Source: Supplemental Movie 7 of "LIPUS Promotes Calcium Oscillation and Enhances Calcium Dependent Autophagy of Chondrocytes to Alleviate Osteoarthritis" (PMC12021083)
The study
The authors apply LIPUS, a mechanical stimulus, to cultured primary mouse knee chondrocytes, made inflammatory with IL-1β, and to mice and zebrafish larvae. They image calcium and autophagy and test which ion channels might be involved.

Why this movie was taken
It belongs to a set of three (Movies 6-8) comparing LIPUS alone, siRNA knockdown of TRPV4 (a mechanosensitive, calcium-permeable channel), and the TRPV4 blocker GSK205. By the order in the text this one is most likely the TRPV4 knockdown, but no condition is printed in the frames shown. Cells are loaded with the calcium dye Fluo-4 AM (green, brighter when cytosolic calcium rises) and seen by fluorescence microscopy in a single field. The clock (min:sec) runs from 00:01 to 04:57. The methods give one image every 0.5 s. The first frame is labelled "Before LIPUS"; LIPUS (1.5 MHz, 30 mW/cm²) is applied for part of the recording. No scale bar is visible in the frames shown.

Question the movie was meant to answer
Does calcium in these cells change before, during or after LIPUS, in which cells, and how does this compare with the other two conditions?

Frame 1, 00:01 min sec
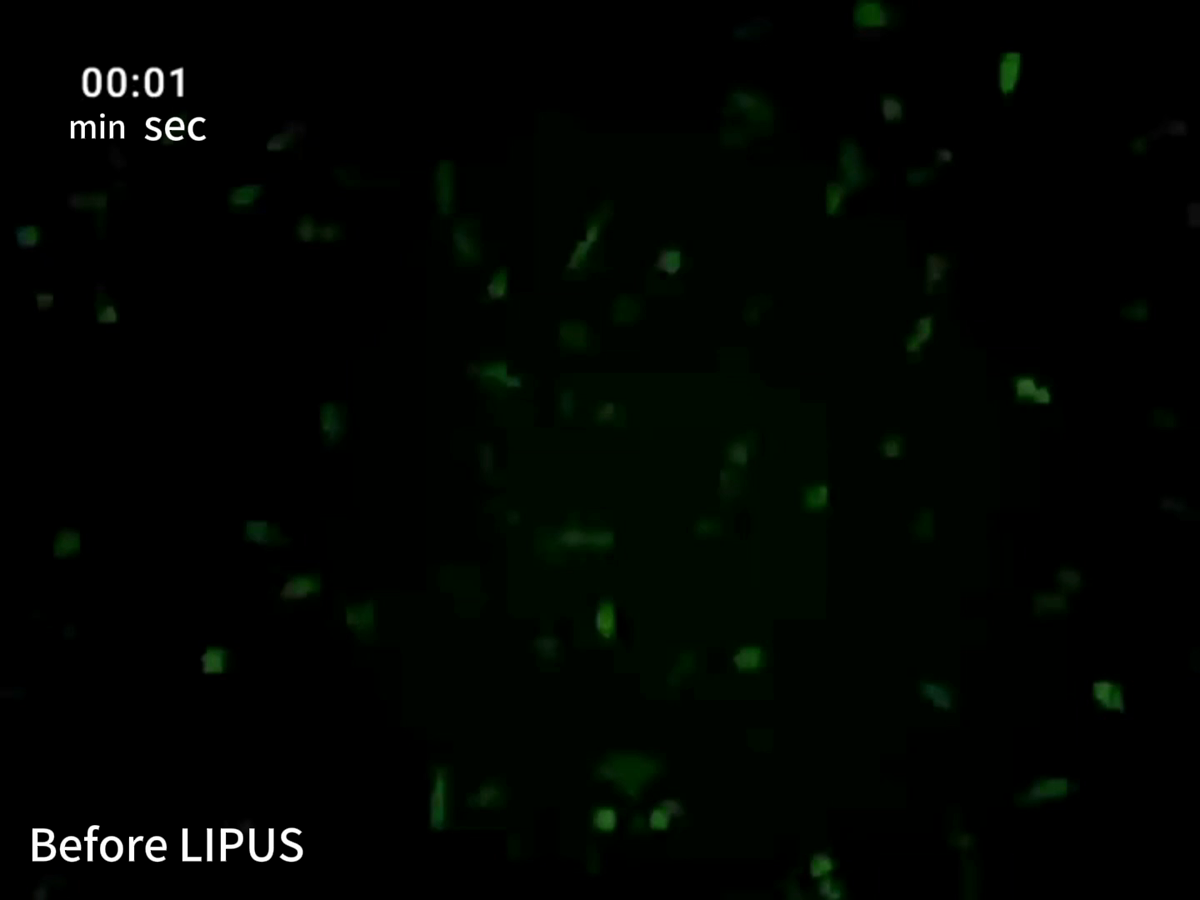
These are primary mouse knee chondrocytes, the cells that build and maintain cartilage matrix, which in the joint sense load partly through calcium. Resting cells generally hold cytosolic calcium near 100 nM, far below the millimolar level outside, by pumping it out of the cell and into the ER. Opening a calcium-permeable channel such as TRPV4 therefore lets calcium rush in, and ER release through IP3 receptors can amplify the rise. In other work, Piezo channels and ATP-driven purinergic signalling also raise chondrocyte calcium, so losing TRPV4 need not silence the cells. The experiment asks whether ultrasound triggers such entry and, if this is indeed the knockdown, how much survives with less TRPV4.

Before LIPUS, the cells appear to be near rest: most of the scattered, separate cells give only faint Fluo-4 signal. A minority, some compact and some elongated, are clearly brighter. These may have higher resting calcium, perhaps from IL-1β or handling stress, or be caught in a spontaneous transient. But Fluo-4 is a single-wavelength dye, so heavier loading or a thicker, rounded cell body would look the same. One frame cannot separate these; each cell's own change from this baseline will be the useful measure.

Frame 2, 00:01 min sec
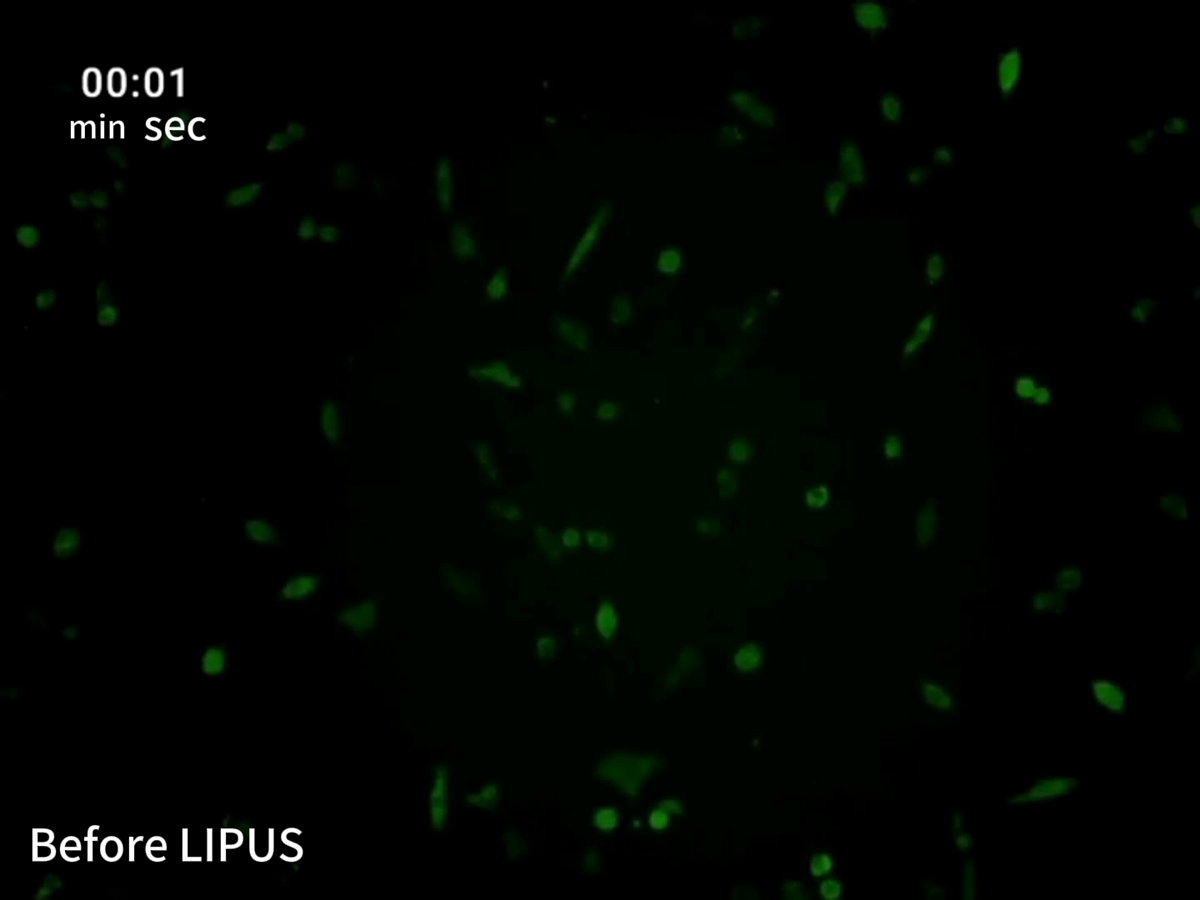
The chondrocytes remain at their pre-stimulus baseline. The clock has not advanced and the same cells are brightest, so the sharper outlines reflect video compression clearing, not calcium entry. This frame is therefore the better reference for later changes.

The cells now separate into rounded ones and spread, spindle-shaped or polygonal ones. Rounded cells are typical of the chondrocyte phenotype, but also of cells that are loosely attached or stressed. Elongated cells are common when primary chondrocytes flatten and begin to dedifferentiate on plastic. Many of the brighter cells are compact, which favours cell thickness as part of the brightness difference, though some spindles are bright too. Shape could also matter for the response, since attachment and cytoskeletal tension affect how force reaches membrane channels.

One correction: not all the cells are separate. Several sit in close pairs, possibly recent daughters, where released ATP or gap junctions could pass a signal on. No such spread is visible yet.

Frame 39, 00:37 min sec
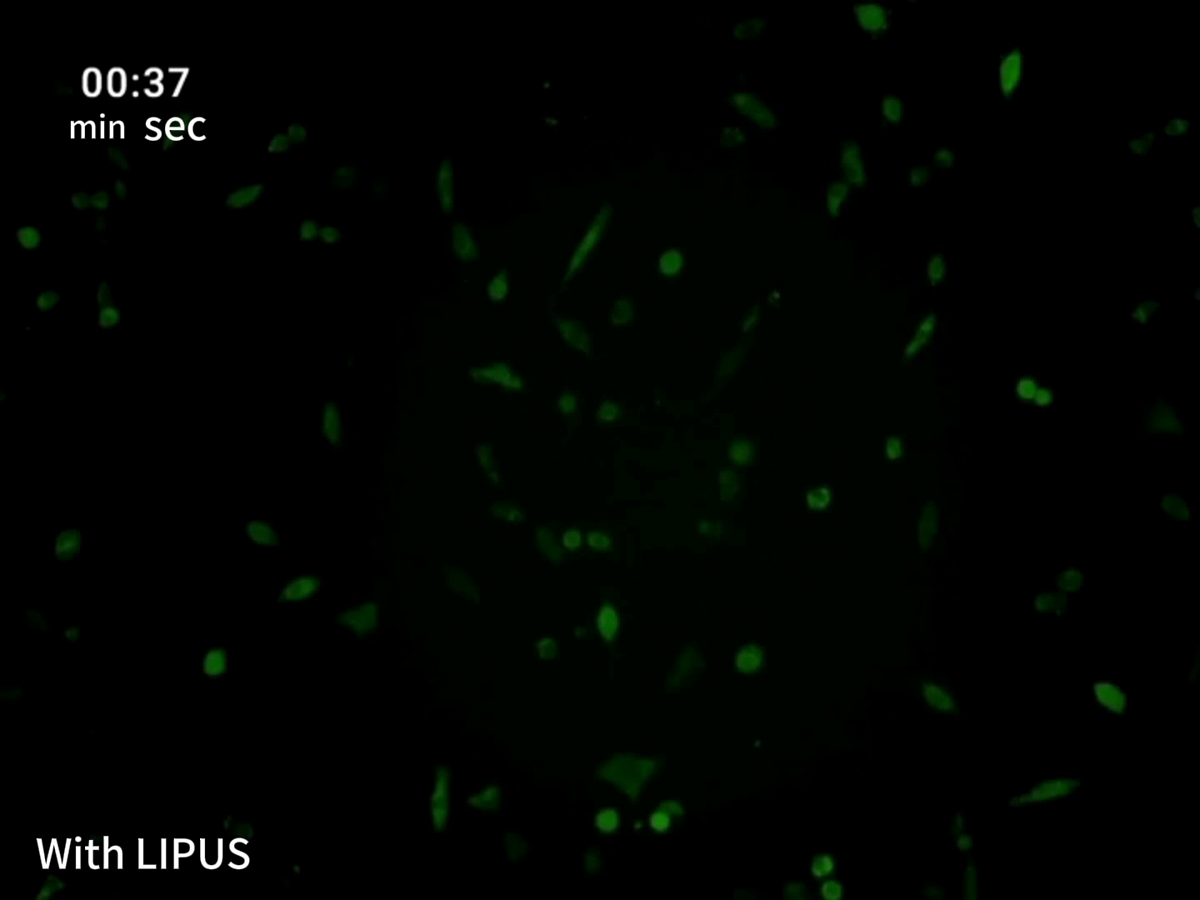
The chondrocytes hold their calcium steady through the rest of the baseline and into the first seconds of LIPUS, which began at about 00:29. No rounded or spindle-shaped cell fires, and no signal passes within the close pairs. One small, dim cell edges up by about 15%, which is hard to separate from flicker so far.

Fluo-4 reports calcium within milliseconds, so ultrasound opening many calcium channels directly should have shown by now. The cells have not made such a fast, synchronous response. That would fit reduced TRPV4, but also a stimulus too weak to trigger entry yet, or a slower route through released ATP and ER stores, which can take tens of seconds. The companion movie that is probably LIPUS alone does not settle this: many of its cells are already firing before ultrasound, and no shared step follows switch-on there either.

The same cells stay brightest for over 30 s without decaying, so a brief spontaneous transient, which I offered earlier, is now unlikely for them. Dye loading, cell thickness or sustained high resting calcium fit better.

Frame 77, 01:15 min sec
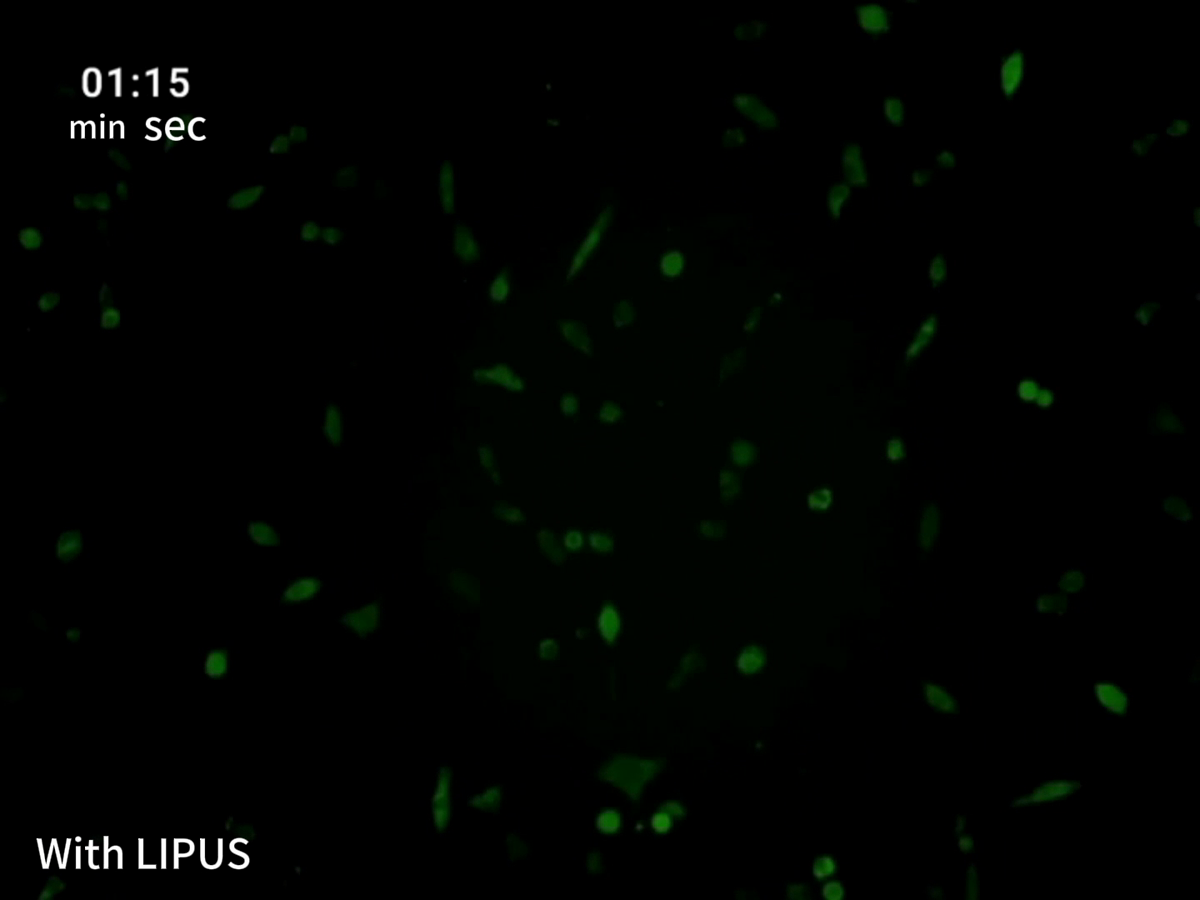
The chondrocytes still keep cytosolic calcium near baseline after about 46 s of LIPUS. No rounded, spindle-shaped or paired cell fires, and the ranking of bright and dim cells is almost unchanged. Calcium transients in chondrocytes typically last tens of seconds, so a widespread response should have been caught. This weakens the slower route I raised, ATP release with IP3-driven ER release, though a longer delay remains possible.

One small, dim cell is an exception: it climbs slowly and is now about 25-30% above its start, beside a pair that does not brighten. A slow calcium leak would look like this, but so would a small cell rounding up or coming into focus.

The cells keep their dye and their shapes, so the ultrasound is not visibly tearing membranes or making cells round up. Any calcium that does enter most cells is probably small enough for pumps and buffers to absorb. The central haze shrinks and the typical cell has dimmed by about 7%, most likely from bleaching, which could hide a small, gradual rise.

The silence fits reduced TRPV4, but nothing here yet shows that these cells can respond; that needs a positive control such as ionomycin.

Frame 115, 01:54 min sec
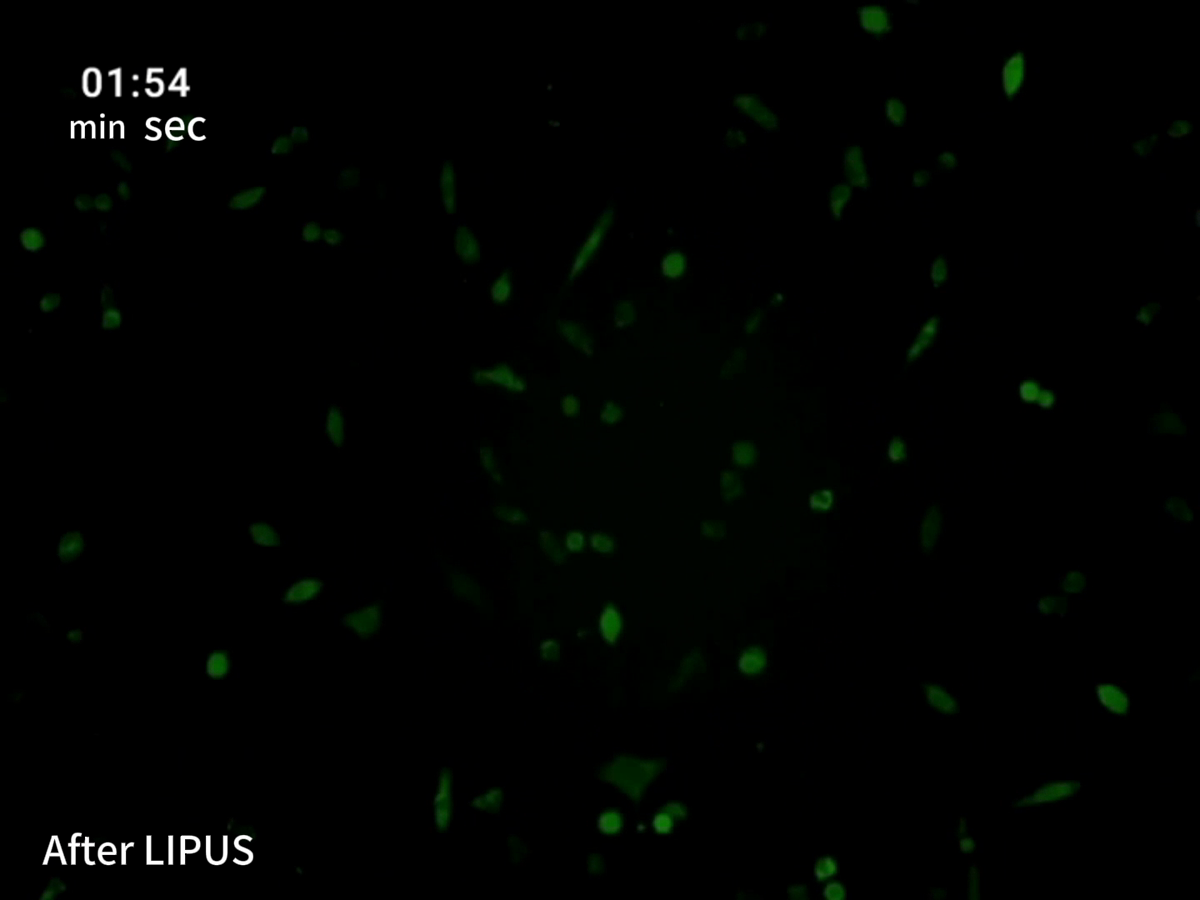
The chondrocytes pass from LIPUS into recovery without a shared calcium response. Stimulation ended at about 01:29, after roughly a minute, and no rounded, spindle-shaped or paired cell jumps or drops across the switch-off. One rounded cell at the edge of the field then begins to brighten slowly from about 01:44, and is some 25% above its baseline by 01:54. It is the first sign of a cell leaving rest, about 15 s after ultrasound stopped.

The lack of a drop is informative. If ultrasound had been holding channels open and sustaining a modest calcium plateau, pumps in the plasma membrane and ER should have begun clearing it within seconds to tens of seconds once entry stopped. Fluo-4 shows only the same slow fading as before, so a sizeable hidden plateau is unlikely, though a very small one could escape detection. Nor does the population show a rebound rise when the force is removed.

The central haze keeps shrinking after LIPUS ends, which supports bleaching rather than an effect of ultrasound. The silence still fits reduced TRPV4, but cannot prove it; a response delayed by minutes remains possible.

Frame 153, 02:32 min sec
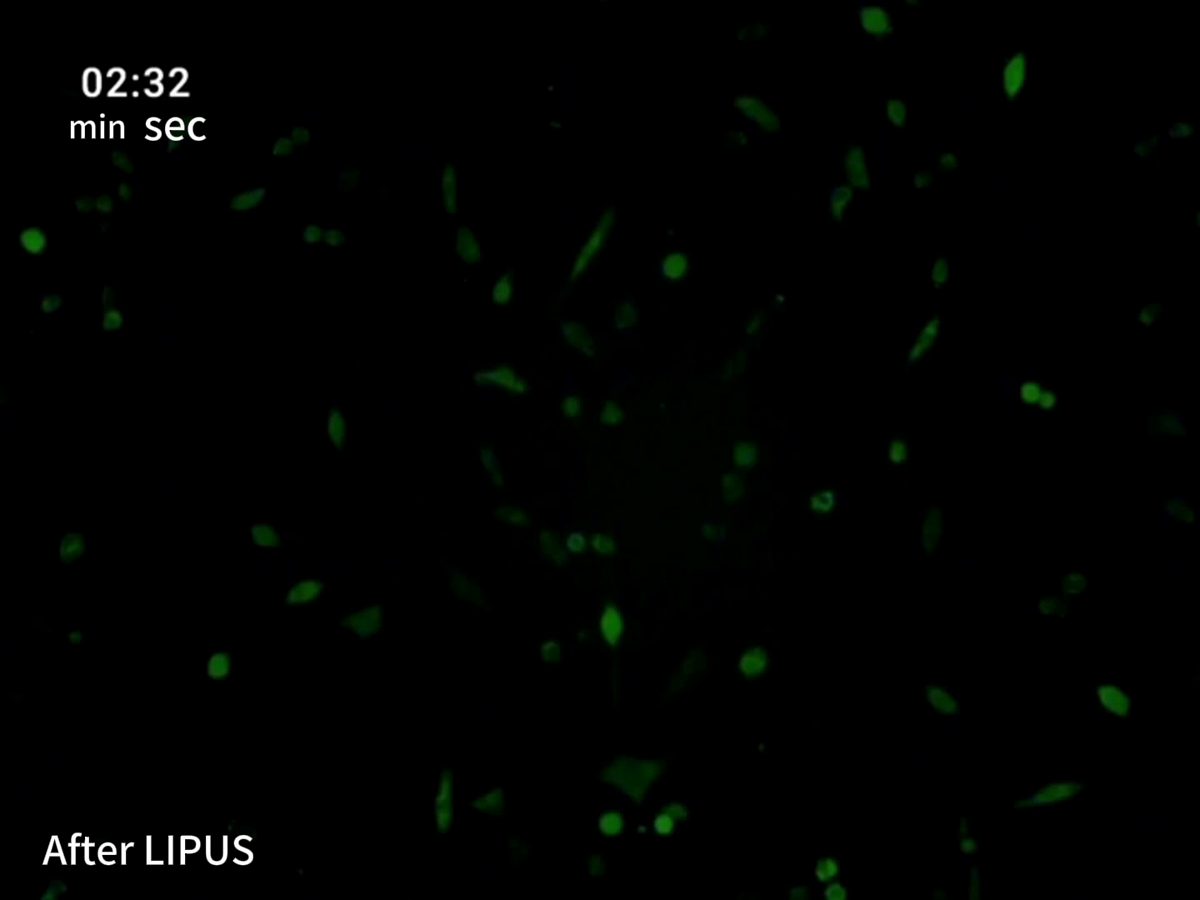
Several chondrocytes now raise their calcium one after another, starting within a minute of LIPUS ending, while most stay near baseline. The rounded cell at the edge of the field, already creeping up since about 01:44, accelerates and peaks near 02:07 at about 2.6 times its resting signal. It drops only to about 1.9 times by 02:24 and then climbs again. A distant spindle-shaped cell rises abruptly from about 02:03, peaks near 02:10 at 2.9 times, and is back to baseline by 02:31. A dim spindle a few cell widths from the rounded one starts up after about 02:20. A bright spindle with a long thin process gains about 25% in its body from about 02:08.

A rise over seconds and recovery over tens of seconds, as in the spindle, fits ER release through IP3 receptors, probably with some entry, then clearance by pumps. Recovery there argues against membrane rupture. The slow foot and second climb of the rounded cell suggest repeated release or continuing entry. The pair lying between it and the dim spindle stays dim, so no wave is visible. Spontaneous firing is plausible (chondrocytes in cartilage fire without stimulation [PMC5719003]); a delayed ATP-triggered response in sensitive cells is also possible.

This updates my earlier caution: at least these cells have responsive dye and working calcium release or entry. It does not identify TRPV4 as the missing step.

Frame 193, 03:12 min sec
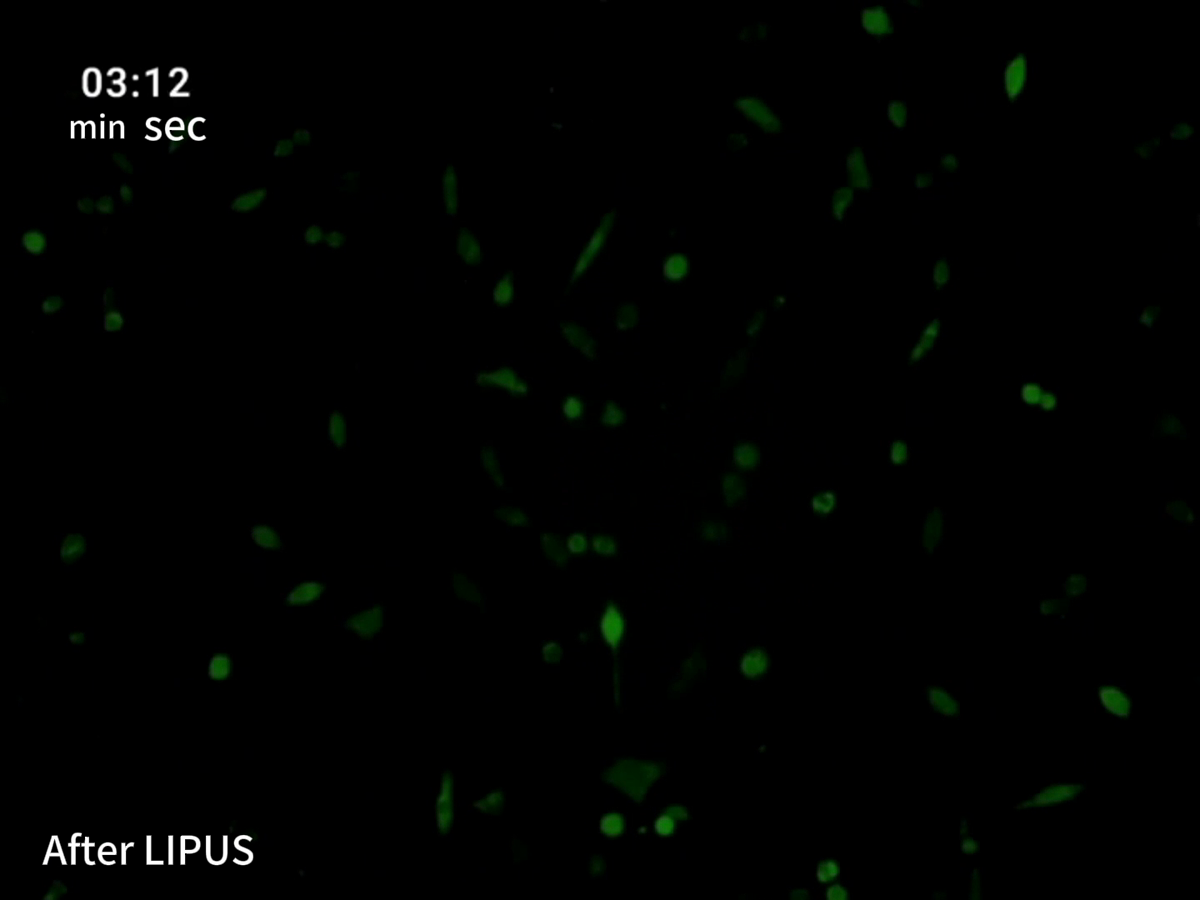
Calcium activity after LIPUS remains sparse, with individual chondrocytes firing rather than the population responding. A rounded cell near the middle of the culture jumps within about 5 s, between 02:52 and 02:57, to nearly three times its resting signal. That is about 85 s after ultrasound stopped, and by 03:12 it is only about halfway back. Its close neighbour does not brighten, so no visible signal passes between them through released ATP or gap junctions. The rounded cell at the edge of the field makes a second, lower peak near 02:39 and then settles, and the dim spindle near it peaks at about 02:41 and recovers. An elongated cell elsewhere begins a slow, low rise. Events scattered in time favour spontaneous, probably IP3-driven, firing over a shared delayed response, though the earlier baseline was too short to measure the spontaneous rate.

A bright spindle-shaped cell behaves differently: its body has climbed slowly since before this interval and is now about 50% above its start, and its long, thin process brightens sharply between about 02:59 and 03:08. A rise in both parts fits calcium increasing through the whole cell, with the process showing it late. A thin process has much membrane for its volume, so small entry counts for more there. A slight change of focus could still contribute to the process signal.

Most other cells stay near baseline, which still fits reduced TRPV4 without proving it.

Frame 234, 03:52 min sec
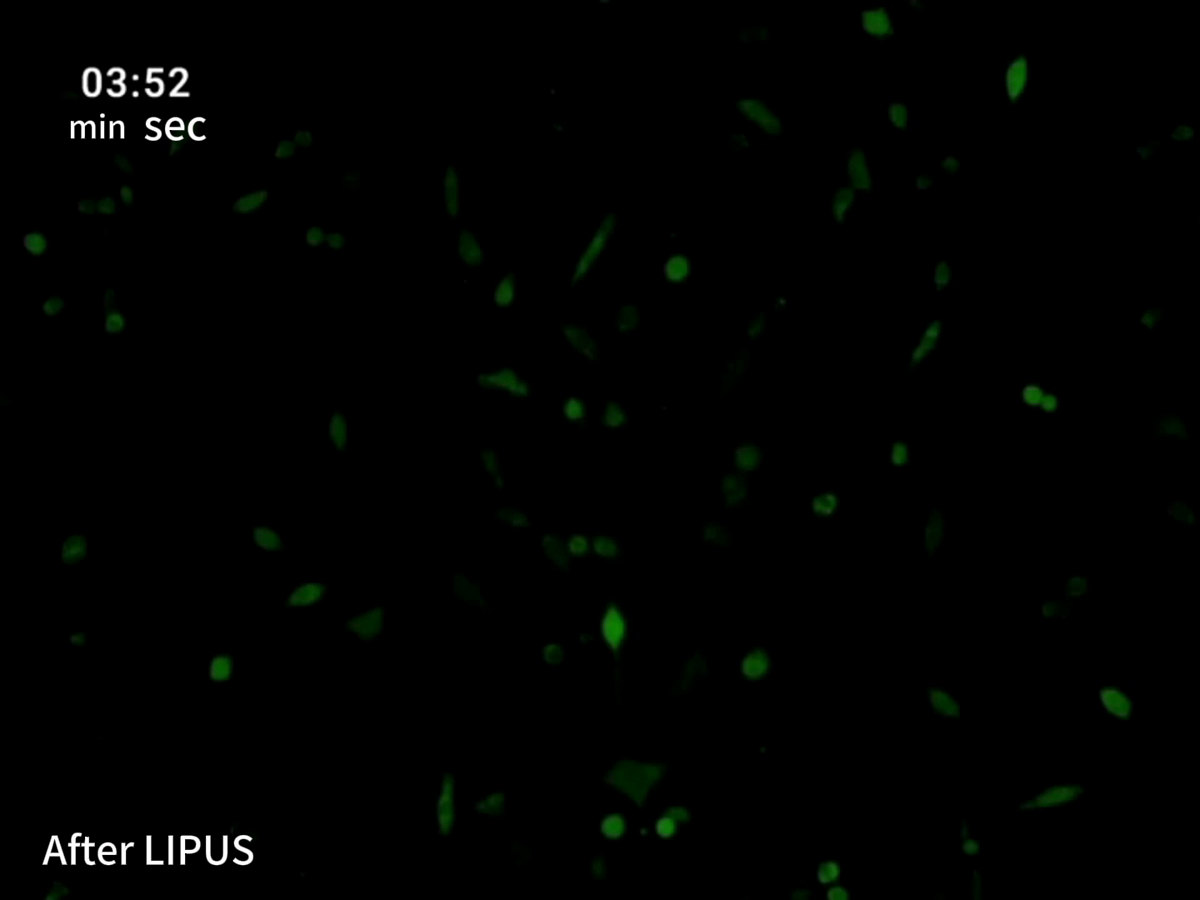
The chondrocytes stay mostly quiet more than two minutes after LIPUS, but two cells reach new peaks. The rounded cell near the middle fires again: it is still at about twice its resting signal when it climbs from about 03:27 to 2.6 times at 03:38, almost as high as the first time. It remains clearly raised at 03:52, while its neighbour stays level. A repeat after about 40 s, from a raised floor, suits IP3-driven oscillation with ER refilling, probably intrinsic to that cell. An elongated cell elsewhere peaks slowly near 03:35, about 50% above its level before it rose, and is back by 03:52.

The bright spindle's process and body now part ways. The process stays bright until about 03:26, then fades over roughly 20 s to a short stub and a faint trace. The body keeps climbing until about 03:40, to some 65% above its start, and only then begins to fall. A thin process can clear calcium on its own because it exchanges slowly with the body. But calcium falling there while it rises in the body is not the simplest reading, and the process could also have thinned, partly retracted or left the focal plane.

No delayed population response has appeared, so a shared response to LIPUS that starts minutes later becomes less likely. The cause of the silence remains untested here.

